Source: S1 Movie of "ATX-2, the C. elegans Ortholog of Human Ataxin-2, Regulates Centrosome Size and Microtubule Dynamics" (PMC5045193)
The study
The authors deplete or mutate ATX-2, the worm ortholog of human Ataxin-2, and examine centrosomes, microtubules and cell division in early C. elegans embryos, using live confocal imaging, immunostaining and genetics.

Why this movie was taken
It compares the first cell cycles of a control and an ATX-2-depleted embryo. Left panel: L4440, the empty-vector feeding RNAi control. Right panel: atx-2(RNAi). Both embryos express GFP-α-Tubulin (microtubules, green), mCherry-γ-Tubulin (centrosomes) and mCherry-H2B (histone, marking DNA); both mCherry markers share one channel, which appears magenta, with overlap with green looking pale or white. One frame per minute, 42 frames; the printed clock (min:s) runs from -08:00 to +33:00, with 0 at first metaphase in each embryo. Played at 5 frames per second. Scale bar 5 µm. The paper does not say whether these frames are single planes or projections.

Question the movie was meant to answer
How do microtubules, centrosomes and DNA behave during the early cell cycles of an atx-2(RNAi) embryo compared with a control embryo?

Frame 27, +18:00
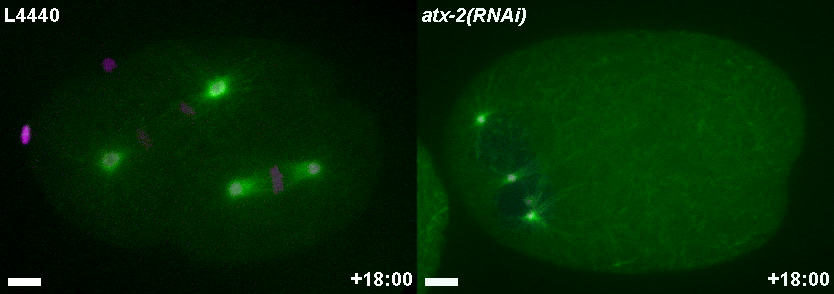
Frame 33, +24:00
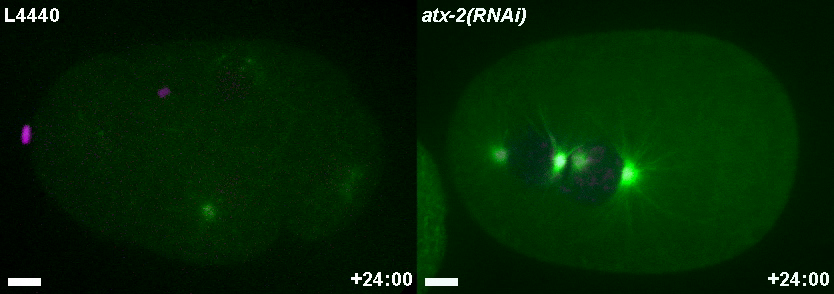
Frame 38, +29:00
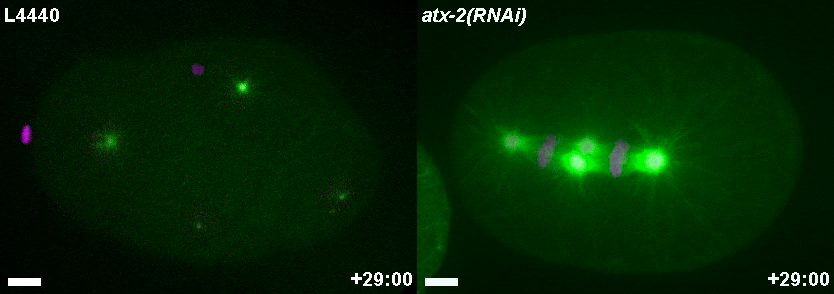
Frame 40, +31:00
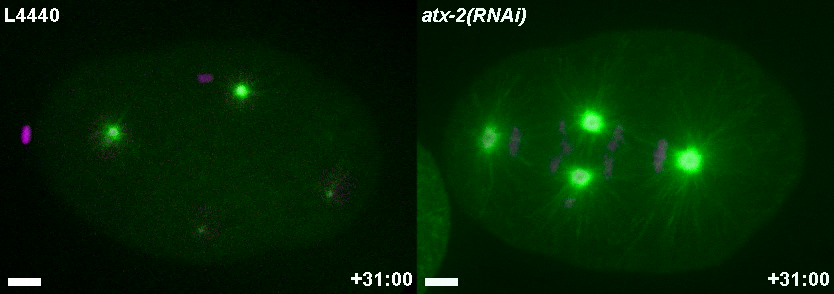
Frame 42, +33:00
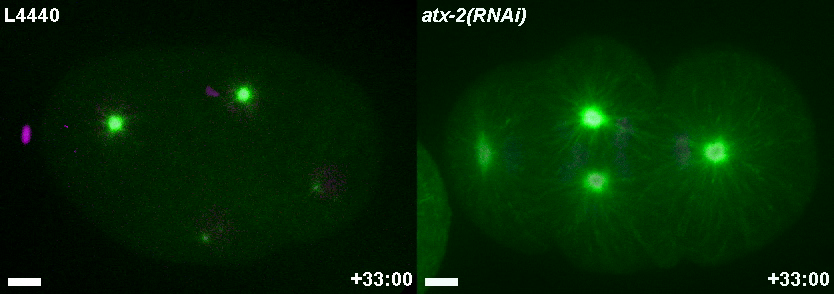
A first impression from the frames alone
After the turn, the anterior end behaves like a posterior: polarity may have been carried around with the cortex. Seen: in the second mitosis the outer centrosome at the original anterior end is smaller and dimmer, belongs to the smaller spindle, and flattens at +33:00, while the opposite outer centrosome stays round. The spindle chain also sits nearer that anterior end. In the control, the posterior centrosome flattens first in both P0 and P1. Known: stronger posterior cortical pulling flattens centrosomes, and P1 centrosomes are smaller than AB centrosomes. Inference: if the cortex turned by about a half turn, PAR-2 and GPR-1/2 may now lie at the former anterior end. This would recast an apparent polarity defect as displaced polarity.

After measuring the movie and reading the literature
Embryo contents turn; new posterior end not proven
In one atx-2-depleted worm embryo (1 of 2 that could be checked) the cell surface and spindle turned roughly a third of the way round or more inside a stationary outline, and at the next division the centrosome at the old front end was dimmer and flattened, but whether front-back identity was carried round is untested.

The decisive test, a polarity marker followed through the turn, cannot be run on these movies, so the first reader's explanation is neither shown nor excluded.

In the one second mitosis available (1 of 1), the outer centrosome at the original anterior end is weaker and flattened. Its mCherry signal is below half that of the opposite centrosome in 9 of 9 frames, and at +33:00 its aspect ratio is 1.87 against 1.07. The metaphase chain lies nearer that end. In the control, the P0 posterior centrosome flattens in this way. The description is largely right.

The turn behind the idea is real in this embryo, and occurs in 1 of 2 atx-2(RNAi) embryos that could be checked. Three indentations of the surface travel clockwise over 0.26-0.36 of the perimeter while the nuclei pass from posterior to anterior end. The outline and neighbour stay still; the control shows no such travel, and the furrow in S2 stays put. The tracks disagree by up to 58 degrees on where posterior cortex would be at frame 18, so the surface did not slide as one sheet. The longest track puts it about 44 degrees short of the anterior pole at frame 28. This is less than a half turn.

Closeness to the cell end is a sufficient alternative, not a proven one. The flattened centrosome ends 36-37 px from the end, the other 86 px. The opposite pole moves further in anaphase, 65 against 36 px, which argues against dominant pulling at the anterior end, although the left pole soon lacks room. AB centrosomes near the cortex spread too, by eye. Against my reading, the control P0 centrosome flattens 69 px from the cortex, and the chain moves about 19 px toward the anterior end before metaphase. The first mitosis, where the pole nearer the cortex elongates, is weak support, because elongation follows the spindle axis and is brief. Dimness is compromised by focus: an inner centrosome more than doubled in a minute, and the authors warn of different planes.

The passages and two figures read in the paper do not mention the turn; Figs 2-6 and the supplementary figures were not viewed. Nearest is PMC3080402, where PAR boundaries rotate by modest angles in embryos with short astral microtubules, some with posterior transverse spindles and two furrows. What remains is one embryo with a much larger turn, worth repeating with PAR-2 imaging.

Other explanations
A. Displaced polarity (first reader), about 30%. For: the longest track, to frame 28, predicts posterior cortex at 224 deg, about 44 deg short of the anterior pole (180) and about 40 deg from the left centrosome; anterior-shifted metaphase chain; dimmer, flattened end centrosome. The other two tracks end at frames 18 and 22 (248, 266 deg) and do not give the final position. Against: surface not rigid; less than a half turn; right pole travels further in anaphase; PAR boundaries can reset during anaphase; in the first mitosis at frames 15-16 the tracks place posterior cortex nearer the round right pole than the elongated left one (inference).
B. Focus or plane effect as the full account, about 15%. For: one-minute brightness swings; authors say centrosomes in atx-2(RNAi) often lie on different planes. Against: the shape change persists in 3 of 3 frames, 40-42 (1.56, 1.64, 1.87).
C. Polarity lost, not moved: cannot be separated from the leading account here.

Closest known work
Nearest opened: PMC3080402. RNAi of rack-1, rab-11, tbb-2, zyg-9 shortens astral microtubules; PAR-2/PAR-6 boundaries shift or rotate (means 5-17 deg), and tbb-2/zyg-9 give a posterior transverse spindle with two furrows. Left as new: a much larger turn of surface plus spindle in one atx-2(RNAi) embryo; its polarity is unmeasured.
PMC12426773 (opened): atx-2(b261), transverse posterior spindles and failed cytokinesis; no turning or polarity marker in passages returned.
PMC6803361 (opened by keyword): rotational cortical flow and spindle rotation in compressed embryos, and cites whole-embryo rotation; orthogonal to longitudinal flow, not end over end.
PMC5829501 (opened by keyword): pulling forces contribute to posterior centrosome disassembly.
PMC4154684 (abstract): axis reversal in SF3a66 mutant, not by later turning as far as the abstract says.
PMC13643532 (abstract): posterior centrosome flattening follows polarity.

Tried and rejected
Image or stage rotation: rejected, outline and neighbour fixed while content turns. Tracker artefact: no travelling indentation in the control, though weak static indentations near 200 and 341-355 deg exist before the turn. Contour thresholding failed for frames 35-42 because saturated asters dominate; not used. Edge finder at frames 40-42 picks the centrosome, not the cortex, so the end distances there use the earlier outline. Aspect ratio did not separate P1 anterior and posterior at frame 29 (1.43 vs 1.36). Inner centrosomes could not be separated automatically at frames 36-38.

